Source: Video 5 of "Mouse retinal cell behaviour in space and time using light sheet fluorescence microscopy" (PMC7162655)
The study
The authors test light-sheet fluorescence microscopy for 3D and time-lapse imaging of the mouse eye, mainly the retinal blood vessels, in normal development and in a disease model.

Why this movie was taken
It is part of establishing live imaging of growing vessels in retinas kept alive outside the animal. It shows the vascular front, where tip cells lead new sprouts, in a normally developing retina from an mT/mG x Cdh5(PAC)-CreERT2 pup. Tamoxifen given at postnatal days 1-3 turns on GFP in endothelial cells (green); imaging was at about day 4-5. Retinas were cut into quarters, mounted in low-melting agarose with their curved form preserved, and kept in medium at 37 °C. Single panel; each frame is a maximum intensity projection, drift-corrected and background-subtracted. One image every 45 s for about an hour; the printed clock (h:min:s) runs from 00:00:00 to 00:59:15. Scale bar 10 µm.

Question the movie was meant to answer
What do endothelial cells at the growing vascular front, and their protrusions, do over about an hour?

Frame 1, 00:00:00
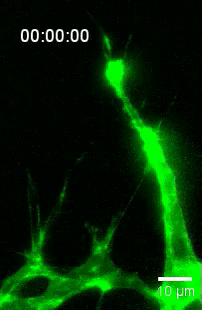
Endothelial cells are building the retina's first vascular network, and this is its growing edge. From other work, astrocytes ahead of the front secrete VEGF-A. Tip cells sense it through VEGFR2 on actin-rich filopodia and lead, while Dll4-Notch signalling holds their neighbours back as stalk cells that lengthen the sprout and form lumen. Sprouts that meet can fuse into loops. Astrocytes are unlabelled here; the reporter is membrane-targeted GFP in recombined endothelial cells, so even thin protrusions show. The experiment asks how stable these protrusions are, and whether they turn into growth or connections within an hour.

At the start, the front is already polarised toward avascular tissue. One sprout reaches roughly 60 µm beyond the plexus: a broad stalk, a thickened segment, then a slender neck ending in a bright swelling that bears a few filopodia. That swelling may be a tip-cell body or a retracting end; one frame cannot say. Two shorter sprouts rise from the plexus, which encloses a small gap. One carries straight filopodia about 20 µm long; the other has a stubby, forked protrusion and a fine filopodium running to the long sprout's side. That could be an early bridging contact, but in a projection the two may simply overlap at different depths.

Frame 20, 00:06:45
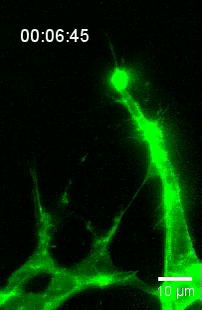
The endothelial cells are remodelling protrusions within minutes, and the long sprout's tip is withdrawing rather than advancing. Its swelling rounds up and its front edge retreats about 2–3 µm, its forward filopodia shorten or vanish, and the neck becomes shorter and broader. Probably actomyosin is pulling membrane and cytoplasm back, though this could be a pause before regrowth. The sprout remains active: a filopodium on its thickened segment lengthens by about 2–3 min and then shortens, while new fine ones appear along the neck.

The bridging filopodium persists, and the long sprout's side is now drawn into a clearer cone where it meets this straight thread. That suggests tension across an adhesive contact, making simple overlap in depth less likely; lumen or junction formation is not shown. The two shorter sprouts also reach each other for the first time: from about 06:00 a very fine arched thread spans from the leftmost sprout's flank to the middle sprout's forked branch, probably filopodia meeting from both sides. In the leftmost sprout, one long process breaks into isolated spots as it thins or leaves the imaged depth, while the sprout's body broadens upward along the remaining filopodia, probably as cytoplasm fills their bases.

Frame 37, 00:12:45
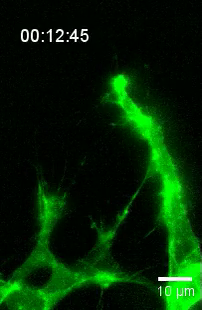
The leftmost sprout has switched from probing to advancing. By about 8 min its body pushes out a side lobe along the fine thread to the middle sprout; the thread is last seen around 9 min and then lost, so this first link lasted only a few minutes. The sprout's tip then thickens, and by 12:45 it is a fan that has moved forward roughly 7 µm between the older filopodia and the isolated spots. Those spots barely moved while the fan spread up to them, so they were probably a thin or out-of-plane process that remained anchored, not one that broke up. Filopodia seem to act as guides, with actin-driven lamellar spreading filling the space between them.

In the long sprout, the tip swelling keeps shrinking and its front draws back almost 2 µm more as its forward filopodium nearly disappears, yet the thick cell mass behind it shifts several micrometres tipward into the neck. That makes wholesale sprout retraction less likely; the nucleus and cytoplasm may be moving forward. Its side filopodia flare at around 8–11 min, then mostly withdraw.

The bridge outlasts them, and a thickening on it now lies nearer the long sprout, suggesting material moving along a stable contact.

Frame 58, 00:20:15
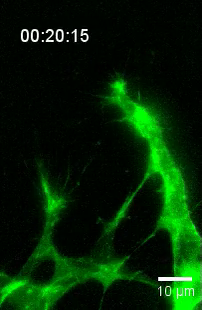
A stalk endothelial cell in the long sprout has sent a second bridge to the plexus, so connections can form well behind the tip. Its side filopodium first shortens, almost vanishing at 15:00, then regrows by roughly 7 µm by 18:45, nearly 2 µm/min, a rate consistent with actin polymerisation. The thread is continuous from about 19:30, and by 20:15 the plexus node reaches toward it with a pointed process while the stalk's side is drawn into a cone. Deformation at both ends suggests an adhesive contact under tension, though a projection cannot prove a junction.

The first bridge thickens along its length as the middle sprout's forked protrusion branches, then shortens to a small fork, and its base dims. That cell is probably moving membrane and cytoplasm into the stable contact and disinvesting in the unsuccessful branch.

The long sprout's tip still does not advance: a forward filopodium of several micrometres appears at about 15 min and fades, and the front draws back about 2 µm more, leaving a smaller, spiky swelling. The leftmost sprout's fan condenses, but its forward edge does not fall back, so the cell holds the ground it gained while reorganising into a narrower body.

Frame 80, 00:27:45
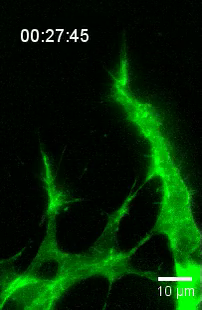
The long sprout's leading cell has resumed extending, ending a withdrawal that lasted until about 21:45 and drew the front of its swelling back roughly 7 µm, partly by shrinking it. Between about 22:30 and 26:15 its spiky swelling sends out a forward process reaching roughly 12 µm; the base then thickens, probably as actin-driven extension is followed by membrane and cytoplasm. Meanwhile the thick mass behind becomes more even, consistent with material spreading along the sprout, though a change in depth could contribute.

The leftmost sprout also builds up a leading process, which thickens forward as its neck narrows. Its fan sends a side filopodium about 8 µm toward the middle sprout; it persists without visible contact.

Both bridges survive. The second is now sturdier, and the first gains a spike beside it while the middle sprout's base fills in. That cell's remaining fork disappears only after 26:15. Within the plexus, the small gap shrinks as surrounding cells probably spread into it.

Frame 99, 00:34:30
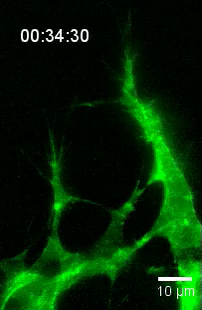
The leftmost and middle sprouts have now joined through a third bridge, so the fan's side filopodium has found a target, and a pair whose first fine link failed at about 9 min is connected again. The filopodium first shortens slightly while small spikes persist on the middle sprout's facing shoulder; between 30:45 and 32:15 a thin thread spans the remaining gap. Filopodia from both cells probably met. The thread then persists, the shoulder forms a cone, and the leftmost sprout begins to lean toward its partners, suggesting adhesion under tension.

The second bridge broadens and brightens, probably as the cells move membrane and cytoplasm along it. The plexus node meanwhile loses its other slender process, leaving an isolated fragment, and the small gap narrows to about half its starting area without closing. Contacts may therefore be selectively reinforced.

The long sprout straightens, and its forward filopodium reaches roughly 5 µm farther. A very faint side filopodium appears by about 29:15, is 15–20 µm long by 30:45 and then brightens. From about 33:45 a barely visible thread curves from its end down to one of the leftmost sprout's forward filopodia, so those two may already be touching. The leftmost sprout's leading process frays into several filopodia.

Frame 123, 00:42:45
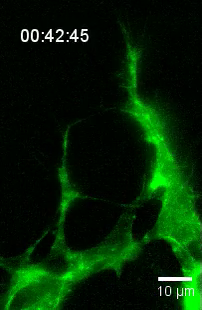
The leftmost and long sprouts have now made contact, closing a larger loop in projection, while the two older bridges weaken. The faint first thread between them is replaced at 36:45–37:30, when the long sprout's side filopodium meets the leftmost sprout's longest forward filopodium; by 38:15 the two form one sharply bent strand. The leftmost sprout then loses its other forward filopodia and keeps one thicker process bent into the link. That suggests contact stabilises the engaged protrusion while unsuccessful ones retract. In fixed central nervous system capillaries, filopodia of approaching tips likewise interconnect before vessels fuse (PMC6557217), but this thread is very faint by 42:45, so it is not yet a vessel connection.

The second bridge starts to thin and roughen by about 37:30, and cytoplasm gathers in a rounded mass at its plexus end. The first bridge frays after 38:15, leaving a blunt, bright lump on the long sprout's side. Actomyosin is probably pulling material back as adhesions weaken, so thickening does not guarantee permanence. The third bridge persists as a thin strand.

The long sprout's tip splays several filopodia, then keeps mainly one; they explore without clear net advance. A slender process from the plexus reaches the leftmost sprout's base by 41:15 and stays attached, adding another link behind the tip.

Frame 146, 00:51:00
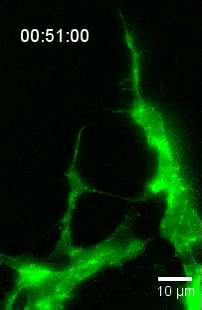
The endothelial cells are swapping partners: most links weaken or fail, while one is rerouted into a direct connection. The larger loop was transient. Its thread fades and opens between about 44:15 and 45:45, leaving a curved leftmost tip, a side filopodium on the long sprout and, at 46:30–48:00, a short-lived free fragment. The leftmost sprout nevertheless keeps moving toward its partner, about 3 µm in this interval, perhaps pulled by its remaining contact or carried by the plexus. Between 47:15 and 50:15 it also sends out and withdraws a filopodium of roughly 12 µm away from its neighbours.

That remaining contact is the third bridge, which now passes from the leftmost sprout along what is left of the first bridge to the bright lump on the long sprout. The middle sprout drops away from it and dims, so its contact probably served as a relay before releasing. The surviving thread brightens and stays taut, consistent with adhesion under tension.

The second bridge thins to a last faint strand beside a blunt plexus end. The slender plexus process stays on the leftmost sprout's base for most of the interval but thins until it is barely traceable.

The long sprout's tip concentrates growth into one forward filopodium, which thickens about 4 µm farther along as its forked partner regresses, probably as cytoplasm follows actin.

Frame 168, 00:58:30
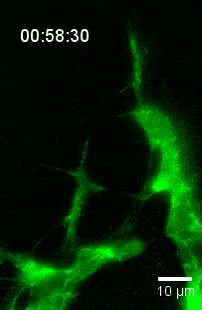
The middle sprout has re-engaged, so the release I described was temporary. By about 54:00 its cell pushes a thin sheet up to the shared contact beside the long sprout's lump. Actin-driven spreading probably restores this link just as the leftmost sprout's thread to it fades. By 58:30 the sheet is dimming too, perhaps thinning or leaving the imaged depth. The second bridge, in contrast, is gone by 52:30, and its blunt plexus end stays apart from the stalk. A fine strand bowing between the lump and the long sprout's upper side stands out by 52:30 and persists, faintly.

The leftmost sprout's leading process shortens by 3–4 µm, and after 56:15 the cell extends a new filopodium of roughly 10 µm away from its neighbours. Its upper part leans another 2–3 µm toward the long sprout while its base dims and thins; the slender plexus link to that base strengthens again at about 54:00–57:00 and remains faintly traceable. A very faint arc again spans to the long sprout's shoulder from about 54:00, so this pair has either reconnected or never fully separated.

The long sprout's forward process keeps its thick segment, but its fine end shortens and its neck thins. Over the hour, exploration and partner exchange far outpace net growth.

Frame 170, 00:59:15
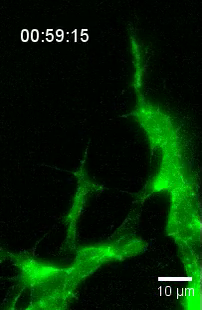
The endothelial cells keep the same arrangement over these last 45 seconds, and the middle sprout is still joined to the shared contact beside the long sprout's lump. Its thin sheet is slightly clearer, with a defined concave edge running up to that contact, as expected for membrane held under tension between two anchors. The leftmost sprout's thread also still reaches the contact, so the fading I noted for both probably reflected thinness or depth rather than release.

The finest protrusions keep turning over: the small side filopodium on the long sprout's forward process nearly vanishes, and the faint arc toward the leftmost sprout can no longer be followed, leaving that larger loop unproven.

The hour therefore ends with provisional links rather than a settled new vessel loop. Filopodia change within a minute or so and bridges last for minutes to tens of minutes, while the sprout bodies move little. Junctions, lumen and flow are not reported by this label.

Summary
Endothelial cells at the front explore with short-lived filopodia, occasionally fill one with cytoplasm, and test contacts with neighbours. In other work, VEGF-A from astrocytes guides tip cells while Dll4-Notch restrains stalk cells; neither is reported here.

The long sprout's tip swelling withdrew and shrank until about 21:45. From 22:30 it sent out a forward process that later thickened. The leftmost sprout turned from filopodia alone (00:00) into a fan (12:45), then a slender body with side branches (34:30).

A bridge from the middle sprout to the long sprout was present from the start, and a second, from plexus to stalk, formed by 20:15. The leftmost and middle sprouts touched briefly at about 06:00–09:00 and joined through a third bridge at about 32:15. The leftmost and long sprouts were linked by a thread from about 34–37 min to 44–45 min. The first bridge frayed after 38:15; the second thinned from about 37:30 and was gone by 52:30. The third was rerouted to the lump left by the first, and the middle sprout rejoined there by about 54:00. No settled new vessel loop was visible at 59:15.

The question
Filopodia extend and retract within one to several minutes, and bridges last minutes to tens of minutes. Many protrusions fail, but some thicken or exchange partners (00:00, 12:45, 34:30, 51:00). Net growth is modest: the long sprout's finest tip reaches no farther at 59:15 than at 00:00, although its thick part does. The leftmost sprout changes more: its body now fills space once held only by filopodia, and after about 31 min its upper part moves some 10 µm sideways toward the long sprout. The plexus itself shifts by only about 3–4 µm, so tissue movement explains part of this at most.

The movie answers clearly for protrusion behaviour, but only partly for vessel growth: it follows few sprouts, in projection, without junction or lumen markers.

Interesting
1. A contact can be handed on. The third bridge changed partner from the middle sprout to the long sprout's lump by about 48–51 min, running along what was left of the first bridge, so failed bridges may leave adhesive sites. I am moderately sure of the rerouting, less of adhesion. Imaging VE-cadherin with membrane in 3D would test it.

2. Thickening did not predict survival. The second bridge was sturdy at 34:30 but only a faint strand at 51:00 and gone by 52:30, with a blunt mass at its plexus end. I am confident of the loss; actomyosin retraction is a guess. Laser cutting would measure tension, and myosin inhibition should prolong bridges if contraction breaks them.

3. The leftmost sprout began leaning toward the long sprout at about 31–33 min, just as its third bridge formed, and its base thinned by 59:15. A bridge under tension could pull the sprout across and draw material from its base, but one coincidence cannot separate this from active migration, plexus movement, loss of the base from the imaged depth or an effect of explant culture. Cutting that bridge and watching for recoil, with nuclear labelling and full stacks, would separate these.

